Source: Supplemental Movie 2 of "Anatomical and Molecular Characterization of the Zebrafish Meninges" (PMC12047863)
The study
The authors describe the zebrafish meninges, the tissue layers between skull and brain, using histology, electron microscopy, single-cell RNA sequencing and confocal imaging. They made transgenic reporters from about 5 kb of DNA upstream of ependymin (epd), a gene expressed by one meningeal cell population.

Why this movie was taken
To follow epd reporter cells in living larvae. First part: 14 h confocal time-lapse of the head of an untreated Tg(epd:mcherry); Tg(epd:gfp-caax) double transgenic, labelled 2 dpf (caption: about 2-2.5 dpf; related figure: from 54 hpf). The inset drawing boxes the head, at left. Magenta is epd:mCherry (the caption says nuclei, though the construct is listed simply as mCherry); green is epd:eGFP-CAAX, a membrane-targeted GFP (caption: cell bodies). Overlap looks white. A clock starts at 0:00:00; scale bar 100 µm; frame interval not given. Later part: a green-only view inside a 3D bounding box. The available caption is cut off, so its exact stage, genotype and scale are unsure.

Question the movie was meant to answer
Where are epd reporter cells in the head, and does their distribution or shape change over time?

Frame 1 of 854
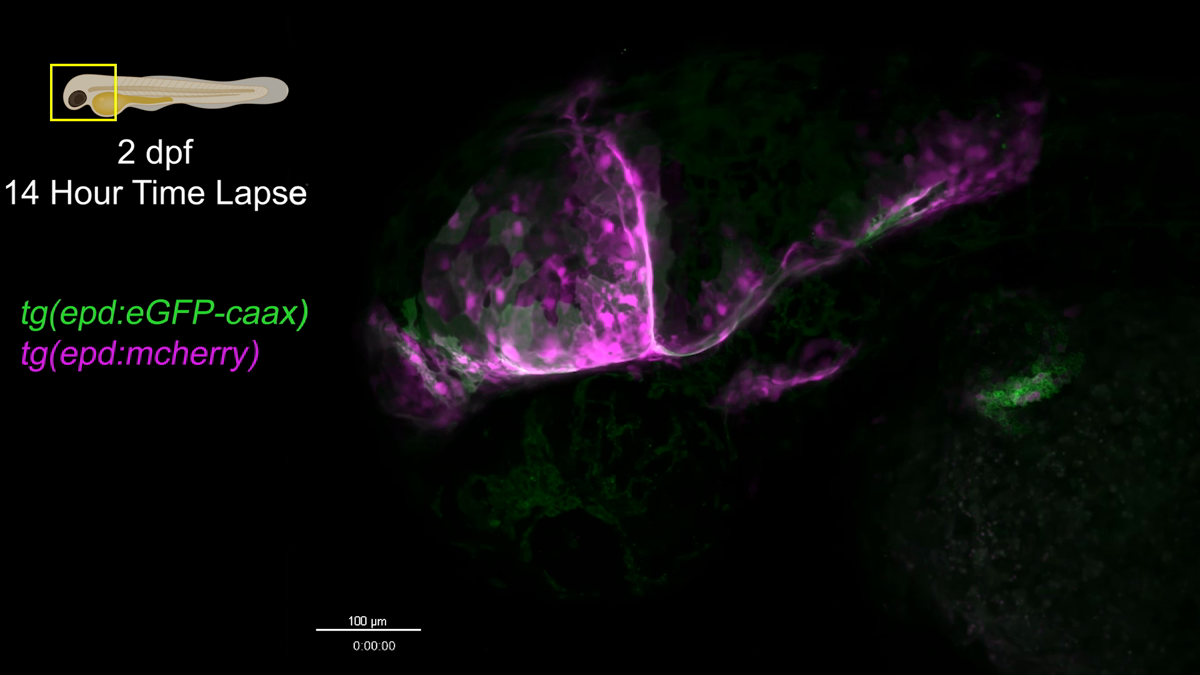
The meninges here are a thin sheet of cells wrapping the larval brain, and their epd-expressing cells are already spread over much of the midbrain. Ependymin is a secreted glycoprotein known from other fish work to be made by fibroblast-like leptomeningeal cells and released into brain fluid; such layers typically supply matrix and help enclose the brain.

In this side view, with the snout to the left, flat, polygonal cells tile what is probably the optic tectum, above the eye. GFP-CAAX outlines their broad, thin bodies, while mCherry is brightest in rounded spots, consistent with nuclei, but also fills some surrounding cytoplasm. GFP varies sharply between neighbours, suggesting uneven transgene expression, so a dim cell is not necessarily epd-negative.

Signal is strongest along the tectum's lower margin and the groove behind it, probably the midbrain–hindbrain boundary. There the sheet may be folded or seen edge-on, so brightness need not mean higher expression. Strands continue obliquely along the hindbrain to a cell-rich patch farther back, leaving much of the hindbrain surface sparsely labelled. The weak GFP in the eye and the patch near the yolk are of uncertain identity.

The time-lapse asks whether this incomplete cover expands, rearranges or holds steady over 14 hours.

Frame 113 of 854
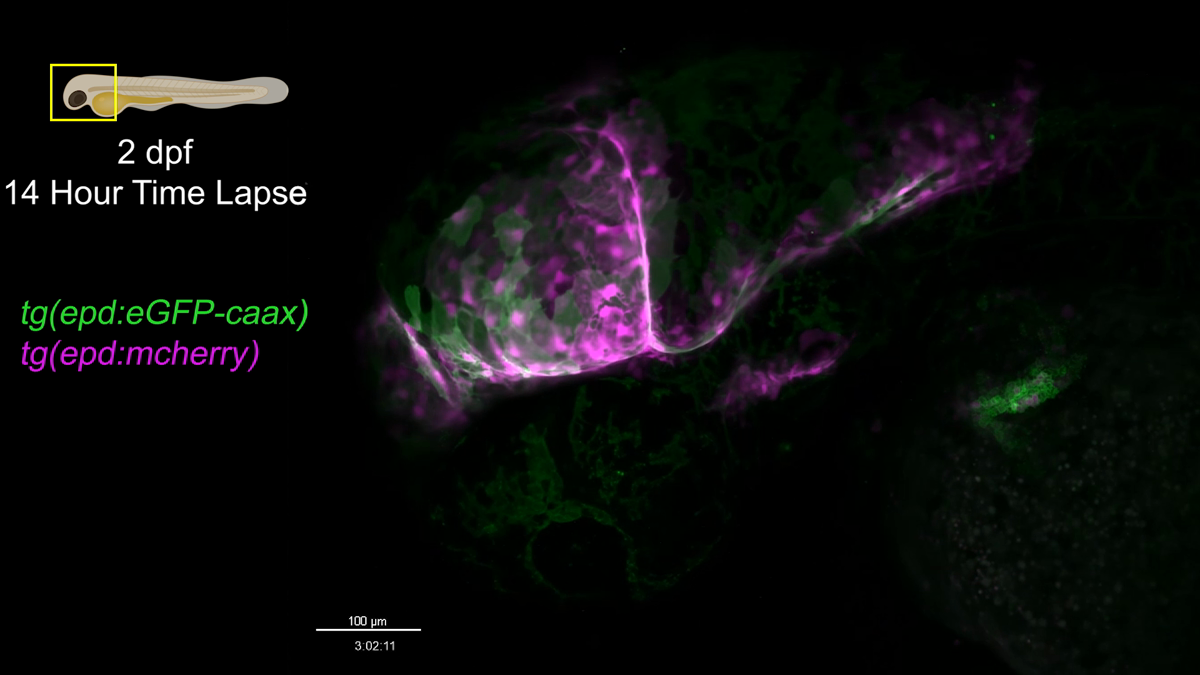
The meningeal sheet is adding cells from within: an epd-expressing cell over the lower front of the tectum divides. Between 0:20 and 0:31 (arrowed) it draws in to a compact, bright body, and by 0:37 it is two rounded, touching cells. Rounding packs the membrane GFP-CAAX and the mCherry into a thicker, smaller volume, so the flash probably reports shape rather than a burst of transcription. The daughters re-spread from 0:43, with spiky edges, and at 1:37 two separate mCherry nuclei lie within flat cells, which makes mitosis far likelier than a dying, fragmenting cell. They separate in the plane of the sheet, which keeps both in the layer.

The sheet also broadens locally. At the dorsal end of the probable midbrain–hindbrain groove, a narrow strip of mCherry-positive cells becomes a lobed sheet, reaching from about 27 to 50 µm behind the groove line in three hours. Cell spreading or newly detectable cells could do this, although slight turning of the growing brain could bring some into view. Elsewhere the territory barely changes and the hindbrain gap remains open. GFP over the front of the tectum rises by about 40%, probably through accumulating reporter.

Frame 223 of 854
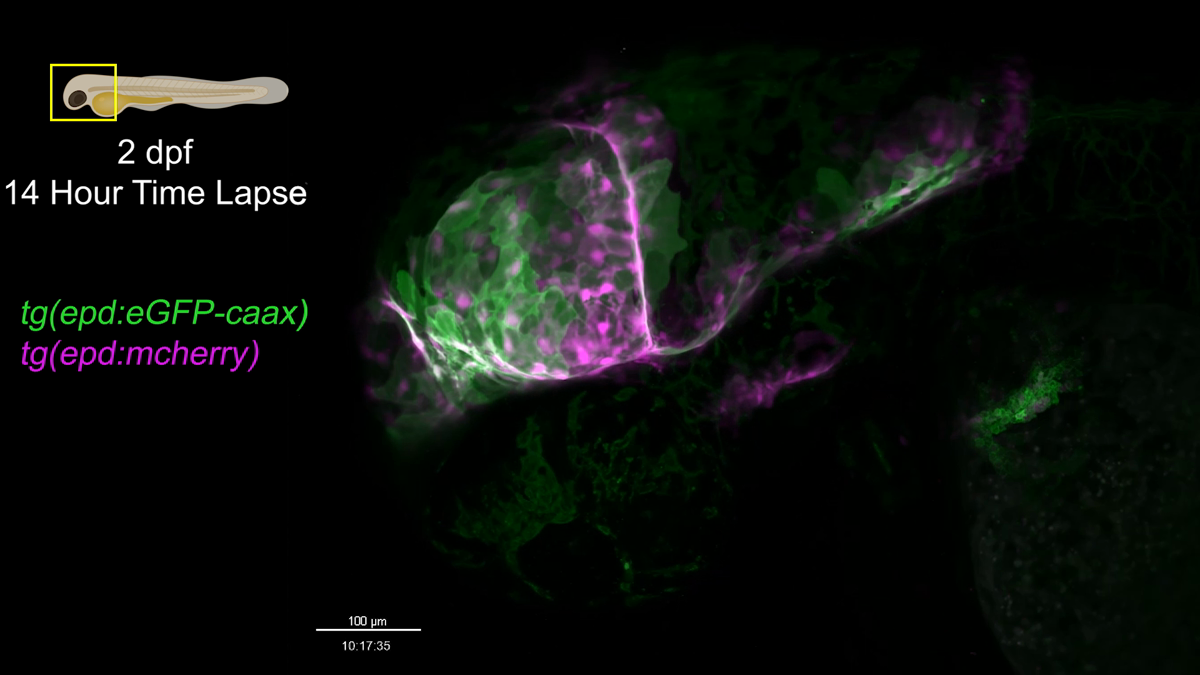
The epd-expressing sheet fills in its labelling, adds cells and pushes out a little at its rear margin. From about 3 to 10 hours, GFP-CAAX over the front of the tectum rises by about 80% within cells already in place, whereas mCherry there rises by only about 20%. Stable membrane GFP accumulating under an active epd promoter fits this better than cells migrating in; the mismatch probably reflects transgene expression or reporter turnover rather than two cell types.

Two more cells round up (both arrowed). Over the front of the tectum, a flat cell at 6:44 is a pair of rounded daughters at 7:05, inside the dark footprint it vacated, and flat again by 7:26. Beside the lower groove, another draws in at 8:35, is a GFP-rimmed sphere at 8:59 and spreads from 9:24. Mitosis is likely, but no daughter pair is resolved at this spacing.

Behind the groove, the sheet at its dorsal end extends to nearly 70 µm from the groove line, and the jagged-edged cell lower down broadens by about 8 µm over a surface already carrying faint mCherry. At the front of the tectum, cells begin to border a smooth, dark channel, probably a vessel. The hindbrain surface remains sparsely labelled.

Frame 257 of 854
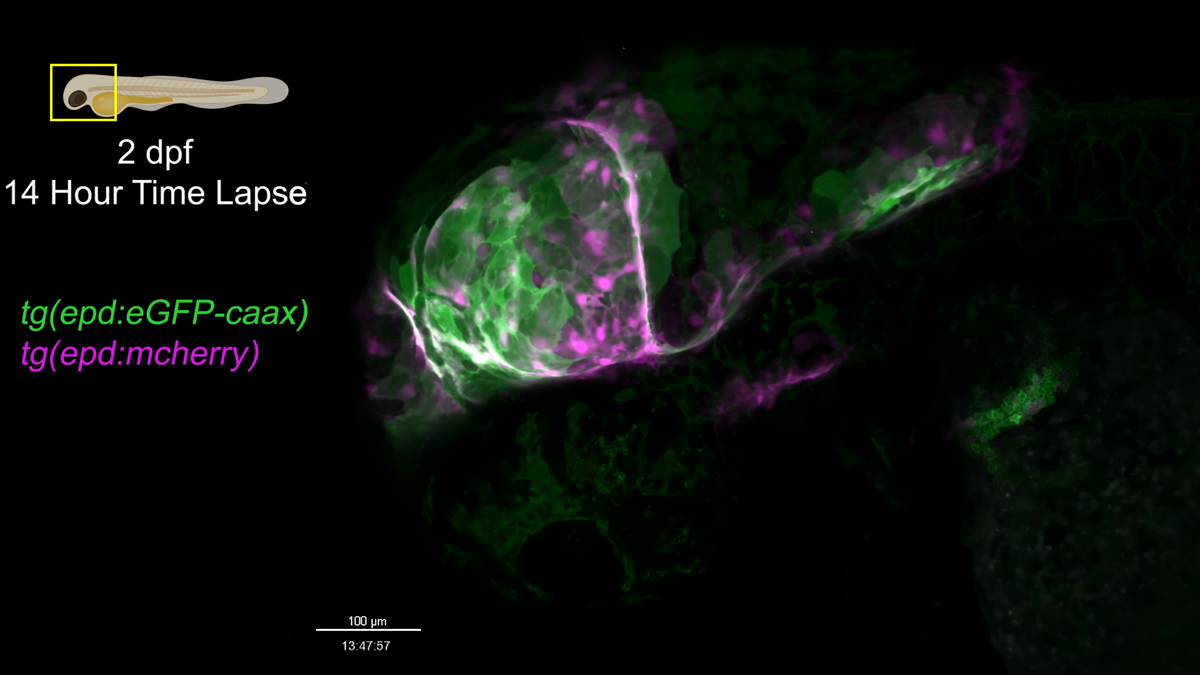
The epd-expressing sheet ends the 14 hours shaping itself around a vessel-like channel at the front of the tectum. A smooth, dark, branching tube about 10 µm wide, only partly bordered before, is now sharply lined on both sides by GFP-CAAX. An unlabelled blood vessel is the likeliest content: in other zebrafish work, epd-positive cells enwrap most leptomeningeal vessels (PMC11220022). No endothelial marker is shown, so the vessel remains an inference, and rising GFP also makes the walls easier to see.

GFP rises by a further quarter or so over the front of the tectum, where cell borders form a sharper mosaic, and it strengthens relative to mCherry along the midbrain–hindbrain groove. This continues the reporter build-up and does not by itself mean that cells make more Ependymin. mCherry slips only slightly over the rear of the tectum while rising at the front, so uniform bleaching alone does not explain the pattern.

The groove and the jagged-edged cell behind it hold their positions, and the sheet at the groove's dorsal end stays broad. I see no clear division, but time points are now about half an hour apart, long enough for a cell to round, divide and re-flatten between them. The hindbrain surface remains sparsely labelled.

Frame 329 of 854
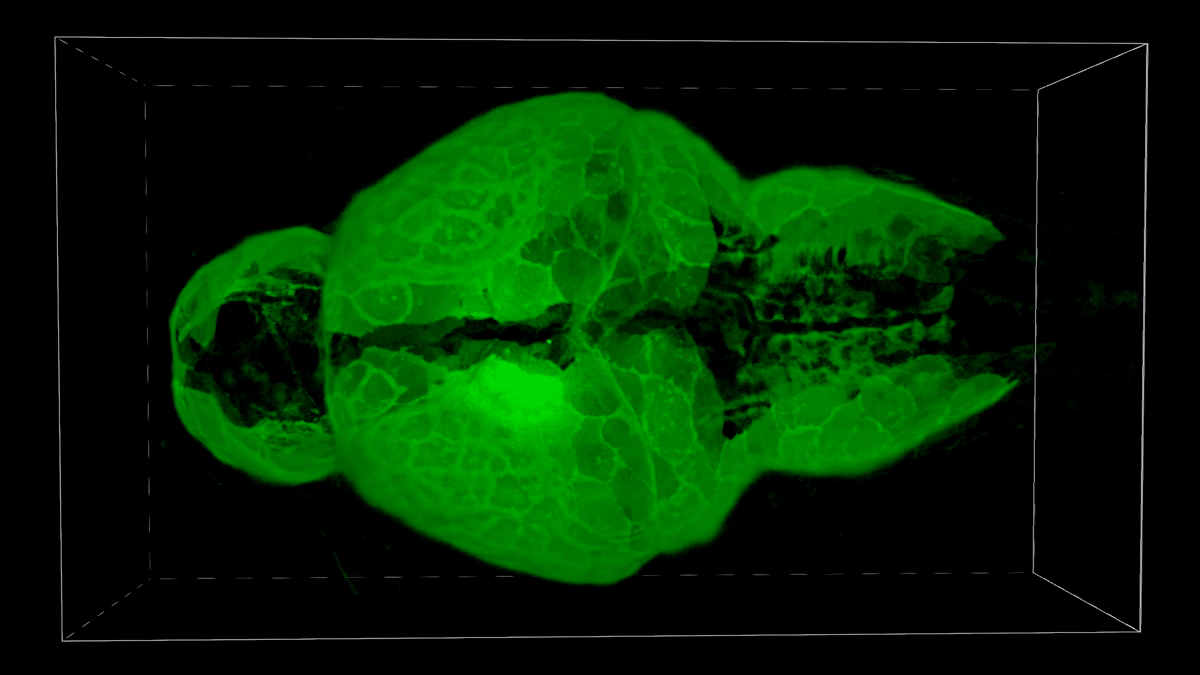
By 5 dpf the epd-expressing meninges form a nearly continuous envelope over the brain. In this top view, with the forebrain to the left, GFP-CAAX covers both tectal lobes, the tissue just behind them and the sides of the hindbrain. That supports later expansion of hindbrain cover, through division, spreading or newly activated expression, but this separate reconstruction cannot show which.

The cells are broad, flat polygons. Their bright borders probably reflect closely apposed or overlapping membranes, as expected of an enclosing sheet, though GFP cannot show whether the junctions are sealed. Paired bright lines diverge from the midline behind the tectum, probably the midbrain–hindbrain groove seen earlier, again marking a fold or a vessel-associated seam.

Cover remains incomplete over the forebrain roof, along the tectal midline and over the central hindbrain, where signal breaks into patches near the probable fourth-ventricle roof. Pigment shadowing could exaggerate these gaps. The intense patch on one tectal lobe is unpaired, so it may be locally thick or unusually bright tissue.

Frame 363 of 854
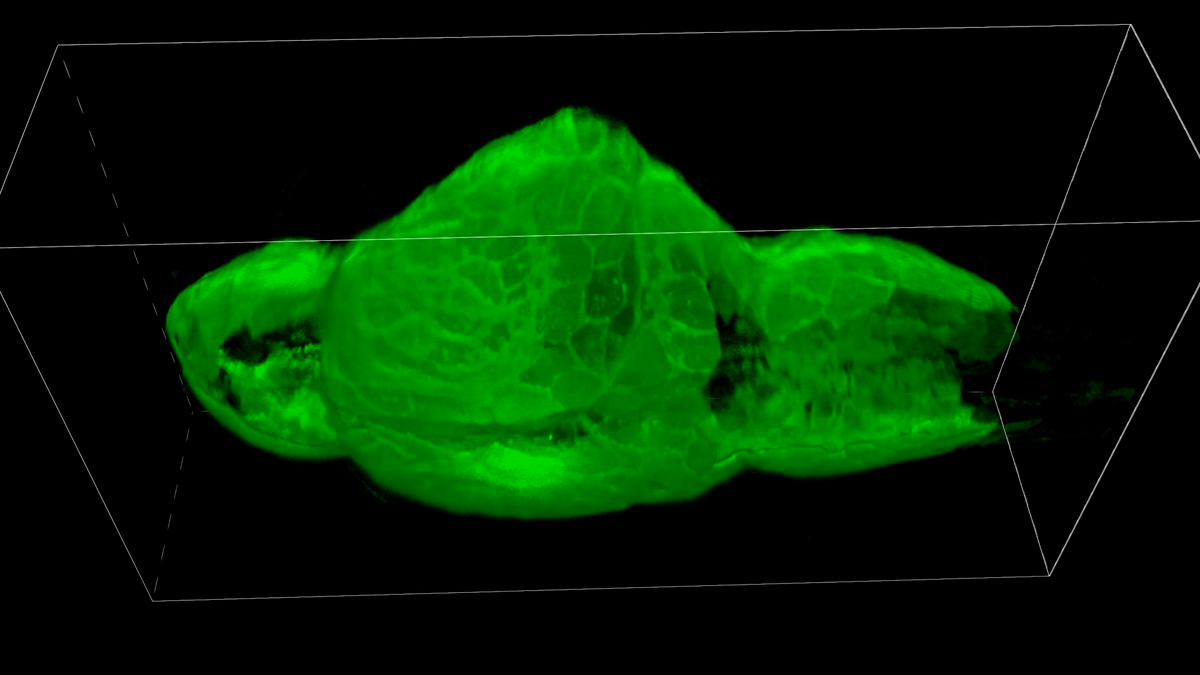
The epd-expressing sheet does not change here. The fixed 5 dpf reconstruction tilts toward one flank, showing the meninges as a curved shell that follows the brain's contours. Broad, flat GFP-CAAX cells continue from the tectal roof down its side and across the flank of the hindbrain, as expected of a layer that encloses tissue.

The bright line at the probable midbrain–hindbrain groove runs down that flank, favouring a continuous fold or seam. Just in front of it, the dim cells keep complete, bright-edged outlines as the angle changes, so they probably carry less reporter rather than being holes. The dark gap behind the next lobe, probably the cerebellum, also persists and ends along scalloped cell edges, though pigment shadowing remains possible. Through the forebrain opening, more signal becomes visible, probably from deeper or opposite-side meninges.

The hindbrain flank is thus well covered at 5 dpf, but this is a separate recording, so how that cover arose remains unseen.

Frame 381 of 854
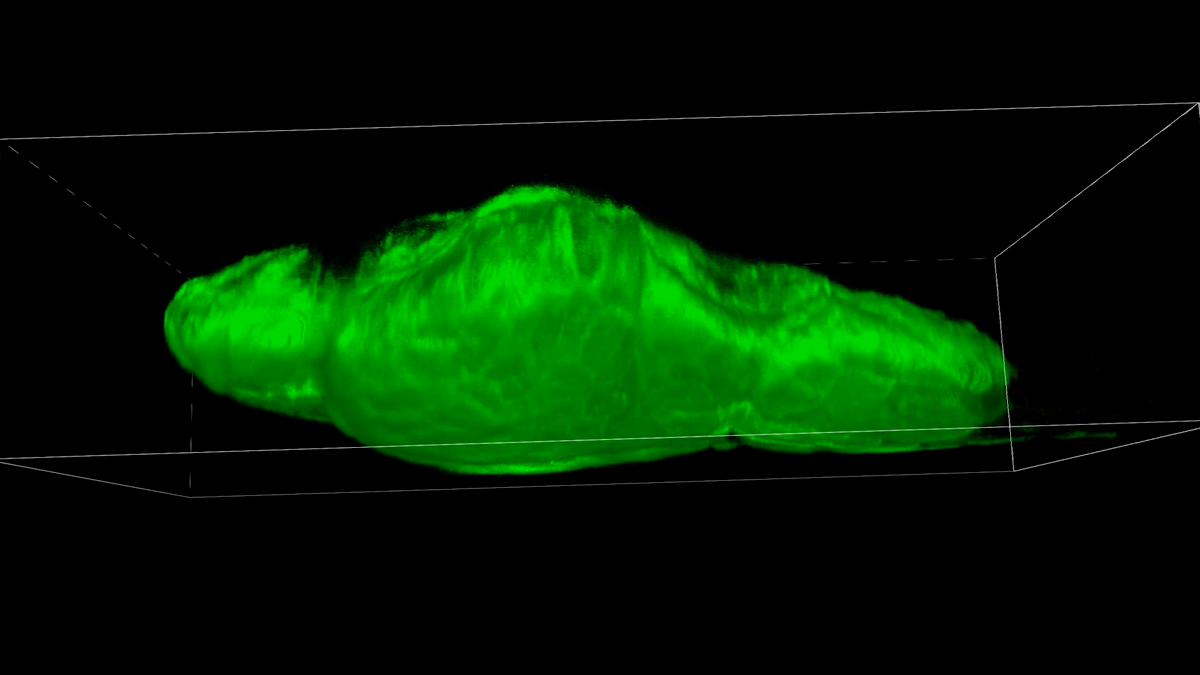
The epd-expressing meninges do not change here. The rotation of the fixed volume reaches the flank and shows that the sheet wraps well down the side of the brain without an obvious break. GFP-CAAX runs from the forebrain over the bulging tectum and along the hindbrain, dipping at the constrictions between these regions, so the layer follows the brain's relief. The probable midbrain–hindbrain groove continues down this side as a shallow crease, further supporting a fold or seam.

The gaps over the forebrain, behind the probable cerebellum and over the hindbrain turn toward the dorsal profile, now the lower edge, and disappear by foreshortening. No cells fill them. The missing cover is therefore mainly dorsal, near the midline.

At the opposite, deeper edge, the shell ends raggedly and opens into a dark hollow. Epd cells may be sparse beneath the brain, but light loss with imaging depth could also hide them. The streaks and brighter bands there probably reflect poor depth resolution and oblique viewing, rather than elongated or more strongly expressing cells.

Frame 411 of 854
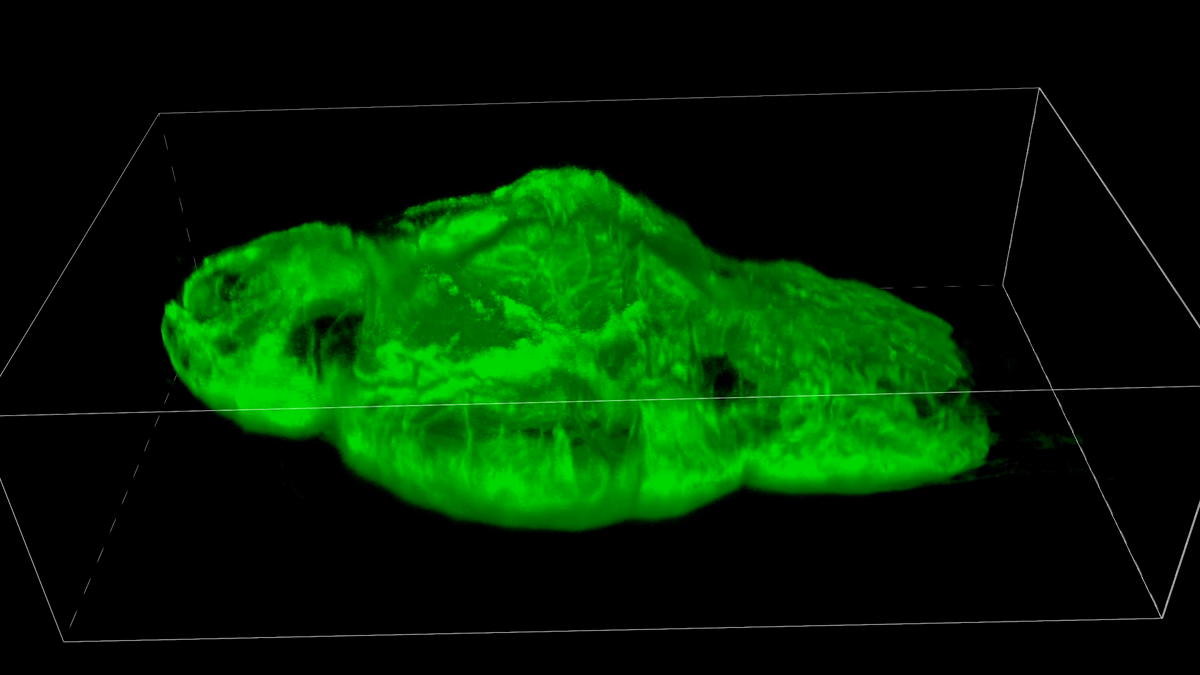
The epd-expressing meninges do not change here. Continued rotation of the fixed volume brings the deep, ventral-facing side into view and shows how the layer encloses the brain: a curved sheet around a space presumably filled by unlabelled neural tissue. The dim central area carries fine curved lines of GFP-CAAX, probably cell borders in the tectal roof seen from inside, which would explain why the hollow noted earlier now looks lined. That signal therefore does not establish a ventral meningeal floor.

A ragged, granular band runs lengthwise within the midbrain. It might be labelled cells in folds reaching inward near the midline, but scatter or autofluorescence at depth is also possible. The flank streaks run in the depth direction, supporting the earlier view that they are optical.

Dark openings remain behind the forebrain and in the hindbrain. They may be the dorsal gaps seen from within, or places where nerves or vessels cross; this view cannot separate these.

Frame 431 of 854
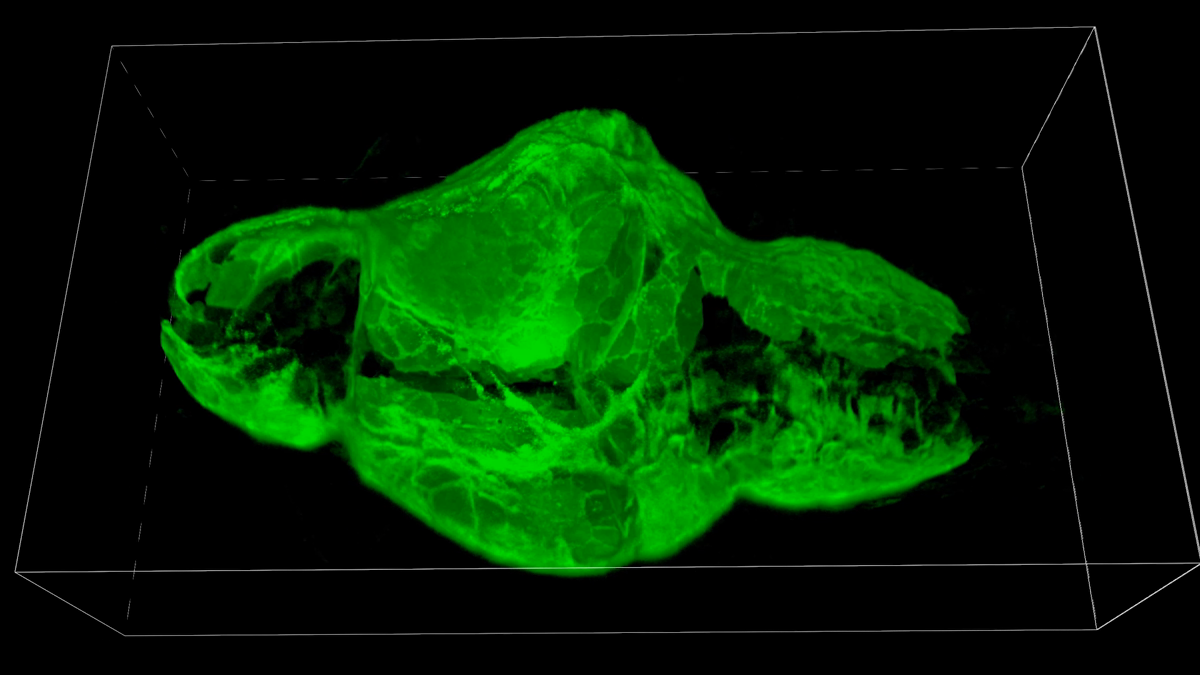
The epd-expressing meninges do not change here. As the fixed volume keeps rotating, we appear to look through the open ventral side onto the inner face of the dorsal sheet. Broad GFP-CAAX-outlined polygons now resolve across both tectal lobes, supporting the earlier reading that the fine curved lines were roof cells seen from inside. With no continuous labelled layer crossing the view, there is still no sign of an epd-positive ventral floor, though deep cells could be too dim to detect.

The openings widen into gaps over the forebrain, along the tectal midline and over the hindbrain, matching the dorsal gaps seen from above. This favours incomplete dorsal cover over the nerve or vessel openings considered earlier. Flat cells end at scalloped edges beside the hindbrain gap, where the remaining signal is lacy.

The granular midbrain band shifts relative to the roof and separates into strands lying across the midline gap, so it probably sits beneath the roof. Inward folds or vessel-associated cells fit, but its granularity leaves an artefact possible.

